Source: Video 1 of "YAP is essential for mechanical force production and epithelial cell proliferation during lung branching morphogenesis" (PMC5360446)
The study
The authors delete the Hippo pathway coactivator YAP from the epithelium of the embryonic mouse lung and examine branching, cell proliferation, gene expression and tissue mechanics.

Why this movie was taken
It is the control in a laser ablation test used to probe the mechanical state of the epithelium; a companion movie shows a Yap-deficient lung. Lungs were dissected at 12.5 days post coitus and mounted on a slide. Epithelial cells carry GFP (green) from the ROSA26 mTmG reporter switched on by Shh-Cre; this GFP is membrane-targeted, so it outlines cells. A strip of epithelium about 10 µm long in the left lobe was targeted for 2 s with a 915 nm two-photon laser. Imaging began immediately afterwards, stated as 1 frame per second for up to 50 s. This file has only 25 frames and no printed clock, so its exact interval and duration are unsure. The ablation site is not marked. Single panel; scale bar 5 µm.

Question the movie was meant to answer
After a strip of epithelial cells is ablated in a control lung, do the surrounding cells change position or shape, and if so in which direction and how fast?

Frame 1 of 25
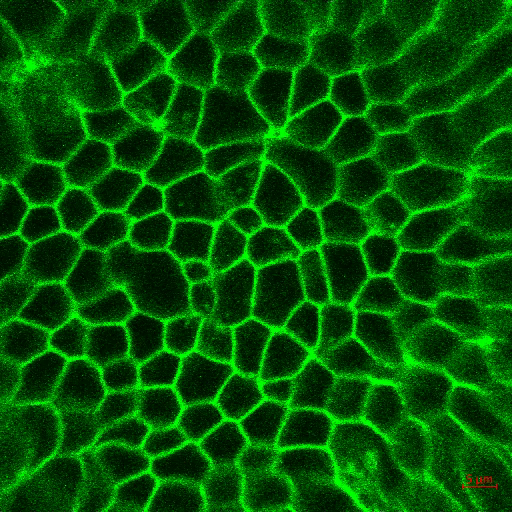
This is the epithelium of an embryonic mouse lung at 12.5 days, a continuous sheet that grows and folds into the branching airway. Shh-Cre has switched on membrane-targeted GFP in these cells, so the signal traces their outlines but does not report myosin or YAP. In epithelia generally, actomyosin beneath the membrane pulls on cadherin junctions, and neighbours balance that pull along with pressure and attachment to the basement membrane. Ablating a strip removes part of that balance: if the sheet is under tension, neighbours should recoil away within seconds, while a compressed sheet would move inward. Recoil speed scales with tension only where friction is alike (fly epithelium, PMC6787039), so it measures tension indirectly.

The laser has already fired, so this is an early post-ablation state without a resting reference. The sheet remains largely connected: polygonal cells, mostly about 5–8 µm across, meet at sharp vertices, with no obvious open hole. Toward the edges, cells appear as long profiles, probably because the curved epithelium is cut lengthwise there. Two places could be the wound. One large profile, about 11 µm across, has a blurred, incomplete border on one side; it could be a damaged cell, a rounded dividing cell or a membrane leaving the focal plane. Along its opposite rim lies a row of small cells about 10 µm long, the length of the targeted strip, with thin, ragged and speckled membranes, as laser-damaged cells might have. Neither can be confirmed from outlines alone.

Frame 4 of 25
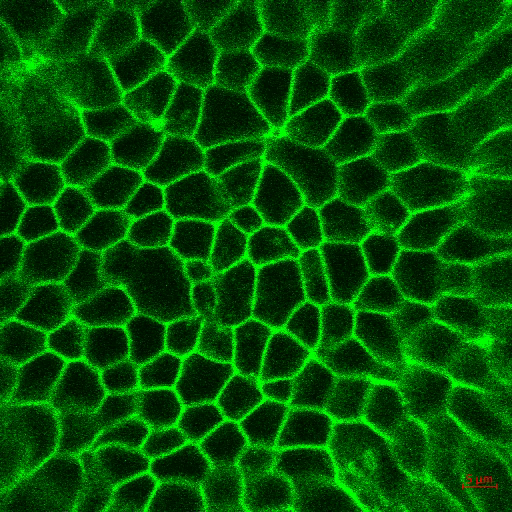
The epithelium opens around the large profile: its outline grows by about 12%, and neighbours on most sides move away from its middle. The far-side border shifts outward by about 0.5–1 µm, mostly by frame 2, narrowing the cell next to it. That border was blurred and is sharpening, so a depth change exaggerates its jump. Vertices two or three cells beyond move the same way more gradually, by about 0.4 µm, and cells along the two ends of the profile part by 0.2–0.3 µm each. The opposite rim moves about 0.2 µm toward the row of small ragged cells, while cells beyond that row hardly move, so drift of the whole explant is a poor explanation.

The large profile is therefore a candidate ablation site. If so, the likely cause is loss of contractile pull there, letting intact neighbours retract under tension they already carried; seconds are too short for growth or migration. Swelling of a damaged or rounded dividing cell could also push neighbours outward. If instead the ragged row is the wound, the rim beside it has moved toward it, not away. The response is lopsided, perhaps because tension or anchorage differs around the site. No junctions visibly break.

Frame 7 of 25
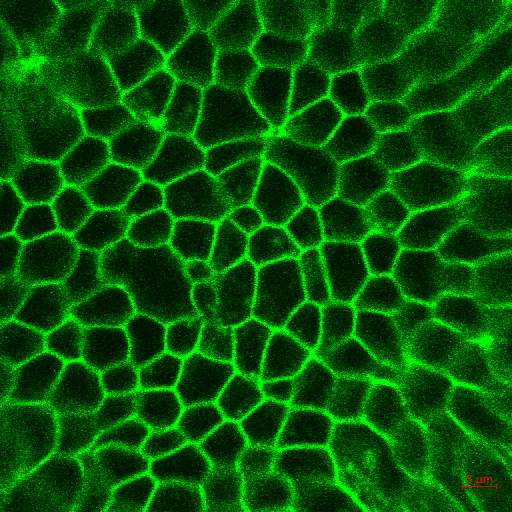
The epithelium is still relaxing outward, but more slowly. On the side that moved most, the large profile's border advances only about 0.1–0.2 µm, while junctions two or three cells beyond it move a further 0.2–0.3 µm, compared with about 0.4 µm over the previous three frames. The opposite rim shifts about another 0.1 µm toward the row of small cells. Each step is small, but outer junctions move the same way in every frame.

A fast start followed by slowing is what a viscoelastic sheet would do: released tension drives neighbours apart, then cytoplasmic drag, cell stiffness and basement membrane attachment absorb it. This modestly favours outward recoil and argues against inward collapse around the large profile. Yet the outer cells now move more than the border itself, whereas recoil from a local wound should usually weaken with distance. Tilting, flattening or settling of the curved explant could therefore be contributing, and a swelling cell could also slow this way. Neighbours keep their contacts and no contractile ring is evident, so probably the motion is passive relaxation before any active wound closure.

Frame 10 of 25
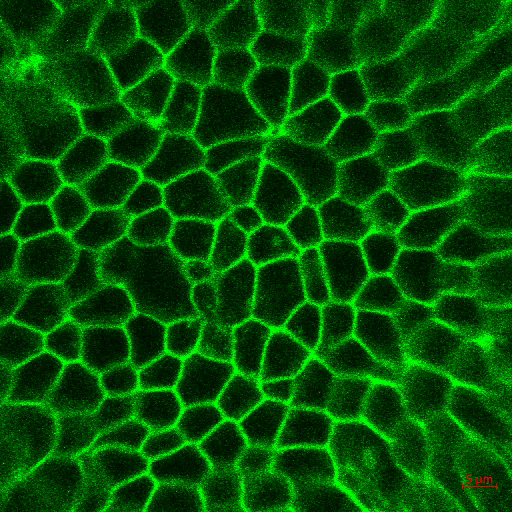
The large profile's border is nearly at rest, yet the sheet beyond it keeps moving. The border shifts by 0.1 µm or less, while junctions farther out on the same side move another 0.15–0.25 µm, almost as fast as in the previous three frames. The border has perhaps reached a local balance between remaining pull, cell stiffness and attachment, but the sheet as a whole has not. Slow yielding of cells and matrix could carry outer cells onward; gradual tilting or flattening of the curved explant would do so too, and explains more easily why they outrun the border.

The cell narrowed by the initial shift does not spring back, and the large profile does not shrink, so neither inward collapse nor closure is visible. Two cells below this side keep showing larger outlines, as if spreading or being cut at a wider level. A blurred membrane between two cells nearby sharpens while a bright focus toward the sheet's edge softens, which probably means a slight tilt or depth change in the sheet, so part of the sideways shift may not be true in-plane motion.

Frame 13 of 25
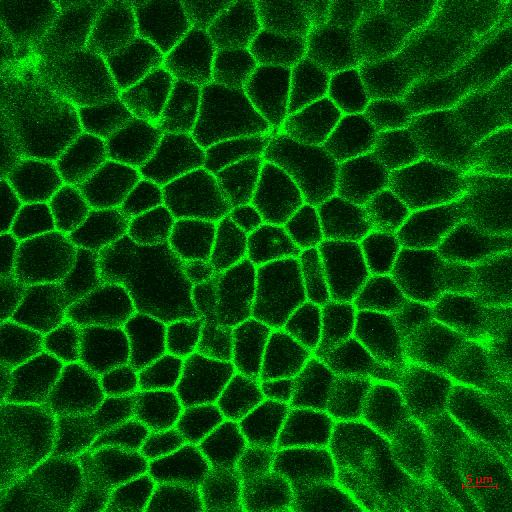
The outer half of the sheet is still moving steadily away from the large profile, so it has not reached balance. Junctions several cells out move another 0.15–0.2 µm, much as in the previous interval, while the profile's own border hardly moves. The narrowed cell stays narrow and the large profile neither shrinks nor closes, so the earlier displacement is being held rather than reversed. Two neighbouring cells continue to enlarge in outline. Steady motion with so little slowing fits slow yielding of the tissue, or gradual settling or flattening of the explant, better than a simple elastic recoil that is nearly spent.

At the opposite rim, the outline of one small profile in the ragged row becomes less distinct. Its outer membrane is roughly a quarter dimmer than in the first frame, while a sharp boundary one cell away has lost much less. This could be membrane failing in laser-damaged cells, which would place the ablated strip along this rim. It could equally be narrow cell tips slipping out of the focal plane, since a border of the cell at one end of the large profile has faded about as much. The rim itself stays almost still.

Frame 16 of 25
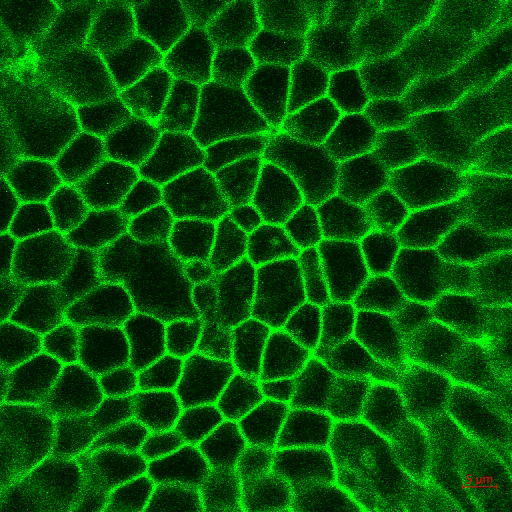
The outer half of the sheet keeps drifting outward at nearly the same slow rate. Junctions several cells from the large profile move another 0.15–0.25 µm, and many beyond the opposite rim move 0.1 µm or less. The large profile keeps its size and the opposite rim holds, so neither inward collapse nor closure has begun. Motion that persists far from the profile while its border rests suggests the whole curved sheet is slowly yielding, tilting or flattening, rather than one wound edge retracting.

In the ragged row, the small profile's outline becomes slightly clearer, while its boundary with the cell beyond stays faint. The small rounded profile beside it keeps its shape. So small a recovery only weakly argues against failing membranes; a slight change in depth fits it, especially since a ring-like internal membrane also sharpens in a distant cell. The border of the cell at one end of the large profile goes on blurring, which again points to depth changing unevenly across the sheet. The ablated strip therefore still cannot be placed along this rim with confidence.

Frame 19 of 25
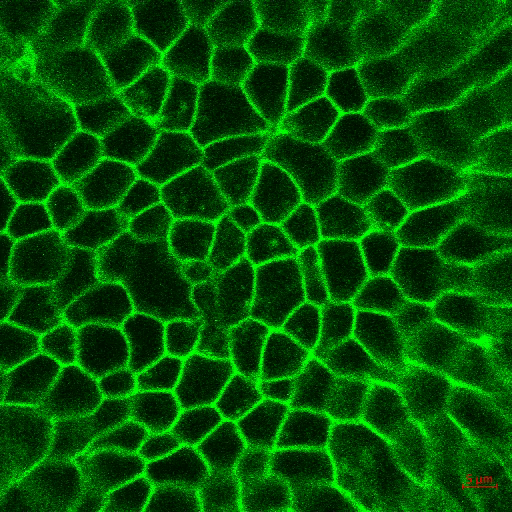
The outer half of the sheet moves outward slightly faster than in the preceding intervals. Many junctions there, including several many cells away, end about 0.25–0.35 µm farther out, while the large profile's border moves only about 0.1 µm. Cells beyond the opposite rim also shift by about 0.1 µm in the same direction, so a small movement of the whole sheet accounts for part of this. Elastic recoil should only slow down, so a late increase in the distance moved, greater far from the profile than beside it, points toward settling, tilting or flattening of the curved explant. Slow yielding of cells and matrix may still add to it.

Depth is changing too: a distant cell loses its ring-like internal membrane, and a bright focus near the sheet's edge opens into a ring. In the ragged row, the small profile's outer membrane and its boundary with the cell beyond fade further, and part of the outline is now hard to follow. Either damaged membrane is breaking down there or the narrow tips of these cells are leaving focus; the simultaneous depth change makes the second hard to exclude. The large profile stays open and neighbours remain joined, so no active closure is evident.

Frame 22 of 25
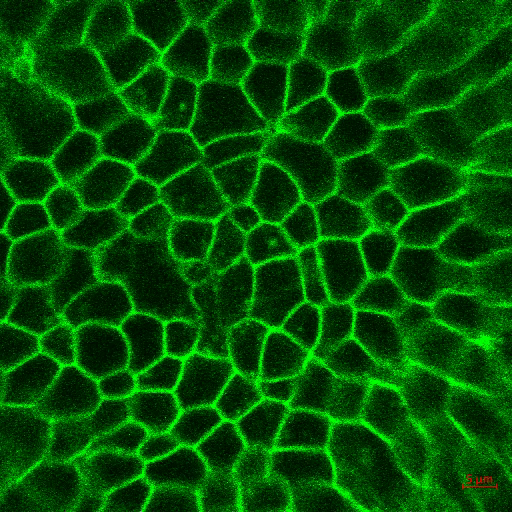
The sheet is still settling slowly outward. Many junctions on the side that moved most end about 0.1–0.2 µm farther out, while the large profile's border moves less than 0.1 µm and the opposite rim stays nearly in place. The profile stays open without clearly widening. Slow yielding of cells and matrix after the release of tension would do this, and so would gradual settling or flattening of the curved explant, because junctions several cells away move more than those at the border.

In the ragged row along the opposite rim, the boundary between the small profile and the cell beyond becomes still harder to follow, so these cells now seem to merge into a faint gap. Surrounding vertices hold position, so any loss of membrane there is not pulling the neighbours apart. A bright rosette-like junction farther along the sheet also becomes more diffuse, as does the border of a cell at one end of the large profile, so a depth change remains as likely as junction failure. Neither inward collapse nor wound closure is visible.

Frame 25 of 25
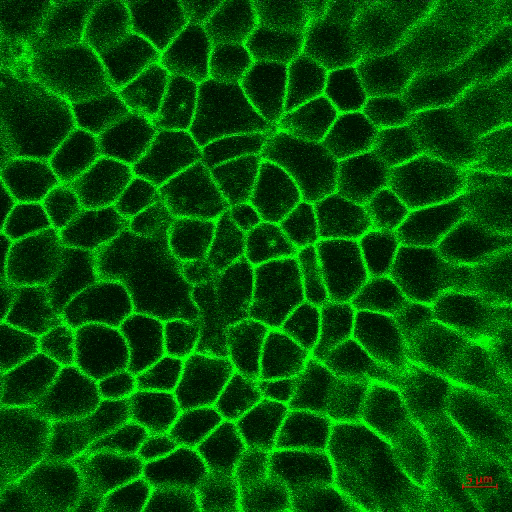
The sheet ends the movie still creeping. Junctions far out on the side that moved most finish about 0.1–0.2 µm farther out, while the large profile's border there has stopped. The profile seems to spread at one end because the neighbouring cell's border blurs there, so this is not clear recoil. The ragged row stays faint and its cells are hard to tell apart, and the rosette-like junction stays diffuse. Other neighbours remain joined.

Taken together, the large profile's border moved outward by about 1–1.5 µm, mostly in the first few frames, while junctions several cells beyond moved about 1.5–2 µm and slowed much less. At the stated one frame per second, the border starts at a few tenths of a micron per second and the outer cells at about 0.13, later averaging about 0.08. The quick early part is what a control epithelium under tension would do, with viscous drag and attachments slowing its recoil. The steady later part, growing with distance from the profile, suggests settling or flattening of the explant as well. The wound is unconfirmed, and YAP's role cannot be judged without the Yap-deficient lung.

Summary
The embryonic lung epithelium is a cohesive sheet whose contractile pull is balanced by neighbours, cell stiffness and basement membrane. Ablation should upset that balance, but membrane GFP reports only the resulting change in shape. Around the large profile, a candidate wound, cells first moved away on most sides, and the profile grew by about 12% by frame 4. Its border on one side shifted about 0.6–1 µm by frame 7, partly because a blurred membrane came into focus, and only about 0.3–0.5 µm more by frame 25. Many junctions farther out on that side kept moving almost steadily and finished about 1.5–2 µm away. Motion was divergent: cells toward the two ends of the sheet moved apart, including some beyond the opposite rim that shifted about 0.7–1 µm, while those just beyond the rim moved only about 0.2 µm. Simple drift cannot explain this. A border near balance within a sheet that is still spreading describes it better than one recoil. The sheet stayed largely connected and the profile did not close over 25 frames, about 24 s if the stated rate holds. Membranes sharpening and fading show that depth also changed.

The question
The movie answers partly. Cells do change position and shape, mainly outward from the large profile and most on one side, with no inward collapse there. Frames 1, 4 and 7 show the quickest movement, and frames 13, 19 and 25 the continuing displacement. At one frame per second, the border starts at a few tenths of a micron per second, while outer junctions start near 0.13 and average about 0.06–0.09. Early outward recoil under tension fits. Later motion does not weaken with distance and briefly quickens near frames 16–19, which favours settling or flattening of the curved explant, and swelling could contribute early. If the ragged row beside the profile is the true wound, its nearest rim first moved about 0.3 µm toward it, so the sign of the response depends on where the laser hit. The unmarked site, missing pre-ablation frame and uncertain interval prevent a firm measure of tension. YAP's role requires the Yap-deficient movie.

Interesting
1. Small cells along the opposite rim of the large profile form a row about 10 µm long, ragged already in frame 1. One membrane there loses nearly half its brightness by frame 25, while a sharp boundary one cell away loses about an eighth. This row could itself be the ablated strip, with membranes failing slowly. But a border of an intact-looking cell at one end of the profile fades as much, so focus change may suffice. Low to moderate confidence. Record the laser path, add a dye that enters damaged cells, and image in depth.

2. Two cells beside the large profile enlarge by about 60% in area, one from about 6.5 to 8 µm across, while some neighbours' profiles shrink. Released tension may let cells spread, or the focal plane may cut tapered cells at a new level; typical cells across the sheet also enlarge by several percent. The change is clear, the cause uncertain. Measure cell volumes in fast stacks, with unablated controls.

3. Two cells well apart, one near the centre and one several cells away, gain a compact internal membrane spot between frames 1 and 25. It could be endocytosed membrane, perhaps responding to tension, or an apical structure such as a cilium or a neighbour's process entering focus. Appearing in two separate cells as depth changes favours focus. Low confidence. Test with endocytic and ciliary markers, mosaic membrane labelling and stacks.

